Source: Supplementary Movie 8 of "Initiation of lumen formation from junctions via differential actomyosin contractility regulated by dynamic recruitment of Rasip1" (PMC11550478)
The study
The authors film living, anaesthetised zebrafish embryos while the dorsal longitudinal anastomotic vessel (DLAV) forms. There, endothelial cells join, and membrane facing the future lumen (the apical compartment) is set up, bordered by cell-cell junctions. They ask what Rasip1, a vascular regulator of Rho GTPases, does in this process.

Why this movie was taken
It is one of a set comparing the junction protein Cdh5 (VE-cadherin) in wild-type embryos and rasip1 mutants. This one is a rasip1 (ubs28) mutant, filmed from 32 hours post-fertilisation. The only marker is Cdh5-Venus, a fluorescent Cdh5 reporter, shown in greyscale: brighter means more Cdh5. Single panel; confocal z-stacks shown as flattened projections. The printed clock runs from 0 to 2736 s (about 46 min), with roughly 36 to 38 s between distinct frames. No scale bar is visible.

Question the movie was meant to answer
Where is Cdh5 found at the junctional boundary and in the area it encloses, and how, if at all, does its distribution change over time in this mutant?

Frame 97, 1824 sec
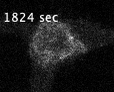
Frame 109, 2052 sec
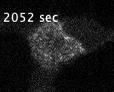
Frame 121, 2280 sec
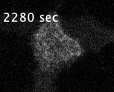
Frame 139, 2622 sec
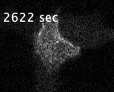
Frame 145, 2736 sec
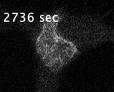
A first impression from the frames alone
Cdh5 foci face each other across the neck base, suggesting the contact is partitioning. Seen: at 2546 s a bright focus sits on each side where the neck joins the body. Thin Cdh5 lines then run along both neck sides, the neck persists, and clusters on the two sides continue to change to 2736 s. Inference: paired foci at opposite inflection points could be ends of a contractile actomyosin link across the contact, or two cell vertices as the adhesion patch splits into a narrow and a broad compartment. Division of a single patch could offer a route to fragmented or multiple lumens in this mutant, although no split occurs in the movie.

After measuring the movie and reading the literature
Bright spots at a narrowing contact: not partition
In one mutant vessel contact, bright adhesion spots appear on both sides of a narrowing neck in 3 of 6 images, but such pairs also occur before the neck sharpens (7 of 29 images), and no bright adhesion line is seen dividing the contact.

When two endothelial cells meet in the forming dorsal vessel, their shared patch of Cdh5 should open into a ring around a cleared apical surface. Without Rasip1 the patch stays filled and its junctions are unstable. The first reader proposed that two late Cdh5 foci facing each other across a neck might mark a contact starting to divide. The tests that would decide this, myosin, actin, an apical marker and depth, cannot be run here. The evidence is one contact in one movie.

What is seen. At 2546 s local maxima stand near both sides of the neck base (z 4.0 and 5.0), and in averaged images brighter edges line the neck. Every image is stored twice, so the window holds seven time points. The pair is present in 3 of 6 images from 2546 s, but also in 7 of 29 earlier images (p=0.32; p=0.08 at the strictest threshold). The right side alone was bright in 28 of those 29. The late right focus begins as a separate maximum at 2394 s and lies 7 to 11 px inside the outline at 2546 and 2660 s. So the foci are not specific to the neck.

What goes against my reading. The neck is not just overall shrinkage: its width fell to 0.64 while the body fell to 0.83. Something narrowed that end selectively, and pairs are somewhat commoner then. Local constriction therefore stays a serious rival, at about 0.22.

A dividing line was sought along the chord joining the foci. The ridge averages -5 grey levels, inside a null range of -13 to +22. An injected line of 50 levels would stand out; one of 30 would not. The same profile finds Movie 9's bright line easily. A faint line, or a cable without Cdh5, remains possible. The clock hides much of the neck.

The paper shows this movie only to 380 s (Fig. 4B), and a search for neck-like words found no mention. It does report detaching and reattaching clusters, inward pulses and occasional persistent constriction, and sustained myosin at mutant junctions (Fig. S6). The nearest shape is in a companion paper, where heg1 and krit1 contacts form loops joined by bottlenecks, contrasted there with rasip1 mutants. Extra luminal pockets in rasip1 mutants were first seen outside the junctional ring, so splitting is not needed to explain them.

Conclusion: foci and neck partly confirmed; partitioning not supported; cause of the neck untested. No neck with paired foci was seen in five other movies, viewed as sampled frames.

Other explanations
(1) Local constriction at the neck base gathers Cdh5 at the two bends, without partition: about 0.22. For: neck narrows to 0.64 against 0.83 for the body; strongest left foci coincide. Against: pairs existed before the neck sharpened; myosin untested. (2) Folded or tilted sheet, or overlying process, seen edge-on: about 0.09. For: side lines; stacks were flattened by maximum or sum projection; heg1/krit1 loops lie in different z planes. Untestable here. (3) True partition or a transverse contractile link: about 0.04. For: paired bends in 3 of 6 images. Against: no Cdh5 line of about 50 grey levels or more, no split within the movie, pair not specific to the neck. A faint Cdh5 line or a Cdh5-free actomyosin cable is not excluded.

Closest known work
PMC11564304 (opened, passages): nearest for shape. heg1 and krit1 mutants form infinity-shaped junctions with apical domains in loops joined by bottlenecks, also 9 of 57 wild-type cases, where 7 of 9 resolve by one loop retracting with Myl9a near the constricting site. Same: a narrowed contact. Differs: loops there have clear interiors, and the paper contrasts rasip1 mutants, which have ectopic junction material. PMC11550478 (source, opened): nearest for the foci; reports moving Cdh5 clusters and constrictions, not this neck. PMC8380458 (opened, passages): rasip1 mutants show ectopic accumulation (about 53%) or collapsed rings (about 34%), and extra luminal pockets starting inside cells outside the ring. Left as new: only that one rasip1 contact narrowed selectively at one end, with intermittent foci near the bends.

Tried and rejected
Every image is duplicated, so persistence over file frames is halved. Bleaching: whole-image mean falls 28.3 to 22.4, but patch mean rises at the end (75 to 82). Plain overall shrinkage as the whole account of the neck: rejected by unequal width ratios. A specific late onset of paired foci: not supported at any of four thresholds. Cdh5 bridge: none found, but a limited-sensitivity test. A first width measure broke up in noise and was replaced by a filled mask. No wild-type neck was found for comparison (Movie 7). Cannot be run: depth, myosin, actin, apical marker, clock-free neck, later times.

